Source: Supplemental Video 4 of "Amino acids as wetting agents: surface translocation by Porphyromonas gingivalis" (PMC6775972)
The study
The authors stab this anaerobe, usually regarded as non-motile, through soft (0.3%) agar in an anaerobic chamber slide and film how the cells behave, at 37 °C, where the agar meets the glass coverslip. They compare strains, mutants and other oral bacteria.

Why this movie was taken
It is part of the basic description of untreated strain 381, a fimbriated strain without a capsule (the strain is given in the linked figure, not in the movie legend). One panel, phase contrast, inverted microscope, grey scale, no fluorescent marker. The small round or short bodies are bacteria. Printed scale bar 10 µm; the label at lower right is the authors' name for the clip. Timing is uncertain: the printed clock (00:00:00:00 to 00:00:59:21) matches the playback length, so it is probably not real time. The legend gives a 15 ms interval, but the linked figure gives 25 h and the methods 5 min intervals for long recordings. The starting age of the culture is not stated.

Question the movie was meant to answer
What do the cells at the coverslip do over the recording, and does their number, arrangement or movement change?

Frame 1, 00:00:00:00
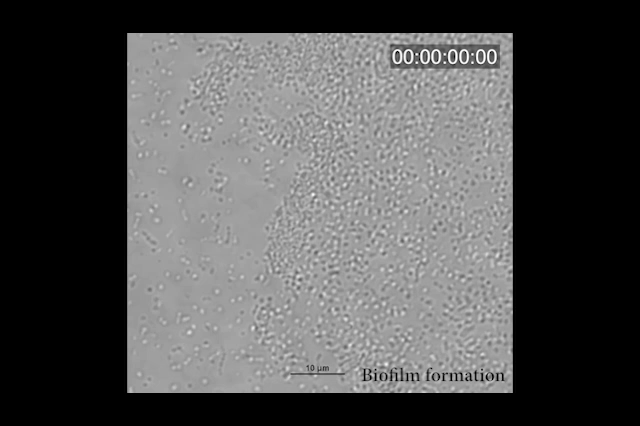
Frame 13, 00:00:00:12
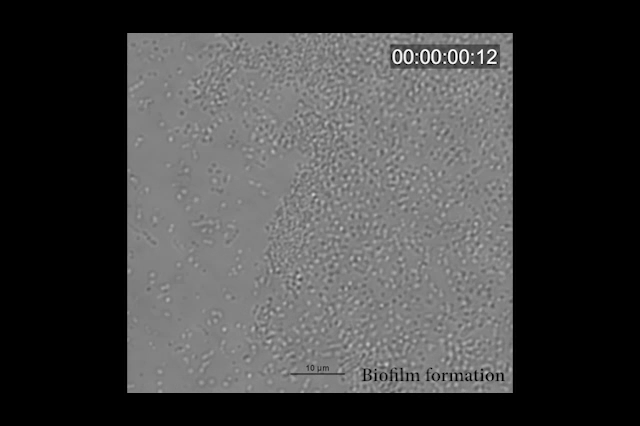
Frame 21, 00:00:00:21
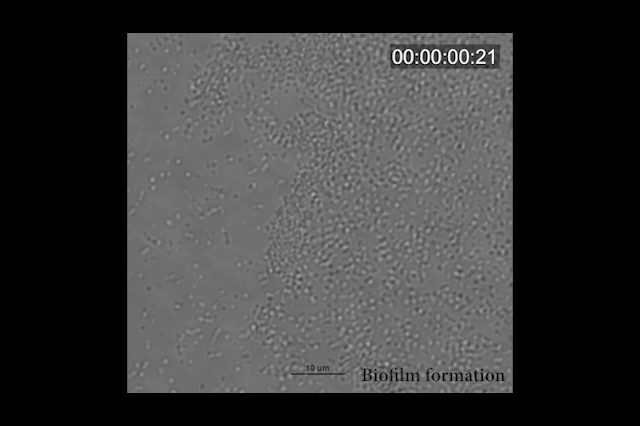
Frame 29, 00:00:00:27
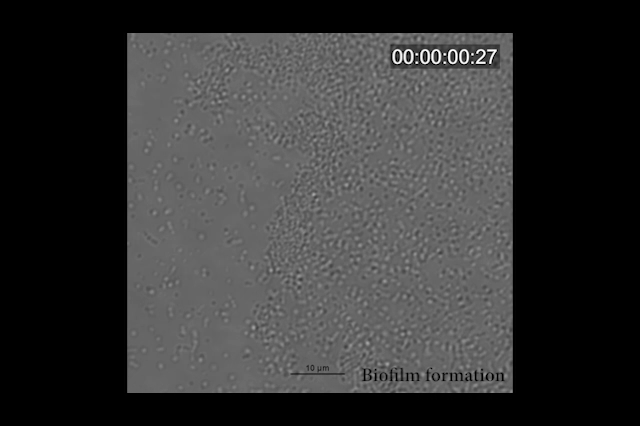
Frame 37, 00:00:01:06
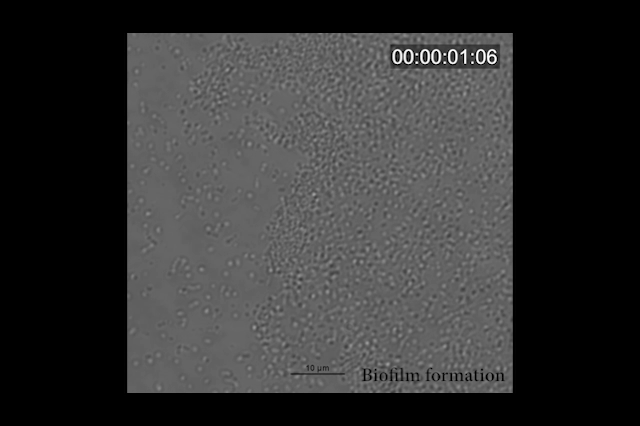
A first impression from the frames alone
Isolated row of cells about 3 µm long stays at one spot while bending and swinging. Seen, per the notes: the row holds its place through more than 30 exposures and changes angle while nearly all other outlying cells are exchanged. Inference: one cell or pole is tethered to the glass and the others are linked to it, so cell-cell linkage and glass adhesion can be separated without crowding. Swinging could be Brownian, flow-driven or active.

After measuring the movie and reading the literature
Cell row pinned by an inner cell, swinging
One short row of gum bacteria stays pinned near one of its inner cells while its ends swing, first mainly one end and later both, until the whole row is gone.

What could not be tested comes first. This is one row; no killed or fimbria-mutant chain at this magnification, and no fast film of it, is available. The force behind the swinging and the adhesive are unknown.

Far out on the open glass a short row of P. gingivalis holds its place while the free cells around it are exchanged. The movie's 1,800 frames contain 200 exposures. In the first 30 the row is plainly the same dark, lobed chain, about 3 µm between its outer dark cores. By the fortieth it is gone. A scratch would neither bend nor leave.

The first reader supposed one cell or pole was tethered. After removal of drift, the still point in e16-e29 is an inner lobe with an arm on each side. A search that did not assume the pivot found that lobe dark in 13 of 14 exposures; none of 65 control windows did as well. Both arms sweep about 95-100° round it (n = 9). Earlier, in e0-e12 (n = 9), the upper-left arm swings through 32° while the lower-right arm stays within 14°, so the row bends. In that period the lower-right half is as fixed as the pivot, and the inner anchor could not be told from a longer attached stretch.

The simplest reading is that a longer contact shrank to one inner contact, which later failed. That order is inferred: the contact is not seen, passing cells cover the change, and in e30-e39 the best fixed spot lies about 3 px from the old pivot, so continuity to the end is not secure.

The row is not alone. Three of six other fixed spots carry a wandering arm stronger than all 47 empty controls; the other three do not. I found no fixed-pivot row in five other movies, but three were not testable, and Video 3's turning doublets also travel.

Free neighbours correlate at only 0.09 between exposures, and the stated intervals conflict. Passive thermal swinging suffices; active motion and pushing by neighbours remain open.

The source paper already reports the main fact: chains attach 'via bottom cell(s)' while others keep moving, and Fig. 1 frame 4a-e shows one with an end cell fixed. Supplemental Figs 1 and 2 show no such row. What is left is an inner anchor and a possible stepwise release, in one row. The observation stands, the tether reading holds in part, and interest is low.

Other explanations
1. Mark on the glass: rejected. It bends, turns and disappears (0 of 20 after e40). <0.01.

2. Replacement by different cells: unlikely for e0-e29 (same lobed shape; the pivot window is dark in all but one of these exposures). About 0.05. For e30-e39 it is open, about 0.35.

3. End tether, as first guessed: not supported in e16-e29, where both ends move more than the inner lobe. In e0-e12 alone, holding by the whole lower-right half, including its end, fits equally well. About 0.1.

4. Active swinging by type IX machinery or 'cell-on-cell rolling': not excluded and not tested. Video 6 shows only a low-magnification margin of treated cells. About 0.2.

5. Pushing or flow: some large angles coincide with touching neighbours (e18, e21, e22), but unobstructed exposures (e20, e25, e26) differ too. About 0.2.

6. Release through growth: 3.7 to 3.9 µm is within halo and focus effects. Untested.

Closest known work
PMC6775972 (source, opened) is nearest: same strain and chamber, chains held by bottom cell(s) with other cells moving. Left as new: an inner instead of an end anchor, and the order of arm release, both in one row.

PMC7847538 (passages read): same group, pseudofilaments and cell-on-cell rolling; no anchored swinging chain in those passages.

PMC9505793 (passages read): wriggling and cell-on-cell rolling with cortisol; no anchored chain in those passages.

PMC5491521 (passages read): adhering bacteria in confined Brownian motion on multiple reversible tethers; a passive parallel, but nanometre-scale and not chains.

PMC8986121 (passages read): adhesin motion by proton motors in Flavobacterium; a possible active drive, no chain pivot in those passages.

PMC9568603 (abstract only): predivisional Caulobacter held on beads; driven by flagellum and pili.

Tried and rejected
- Raw coordinates: apparent pivot drift of about 5 px, mostly removed by registration.
- Automatic second-arm angles: close to empty controls when cells overlap, so 18 clear exposures were used.
- Pivot refinement in e30-e39 locks on to passing cells; the unbiased map then puts the best spot about 3 px away. Against continuity.
- e0-e15 as evidence for an inner pivot: rejected, since spots along the row tie and 3 of 65 control windows match.
- All fixed spots as swinging tethers: rejected; 3 of 6 are no different from empty controls.
- Arms turning more together late (r = 0.80 against 0.52, n = 9 each): too few to claim.
- Video 3 doublets: lower one wanders about 13 px in x and 22 px in y, upper one leaves (whole-field drift not removed).
- Growth of the row: not resolved.

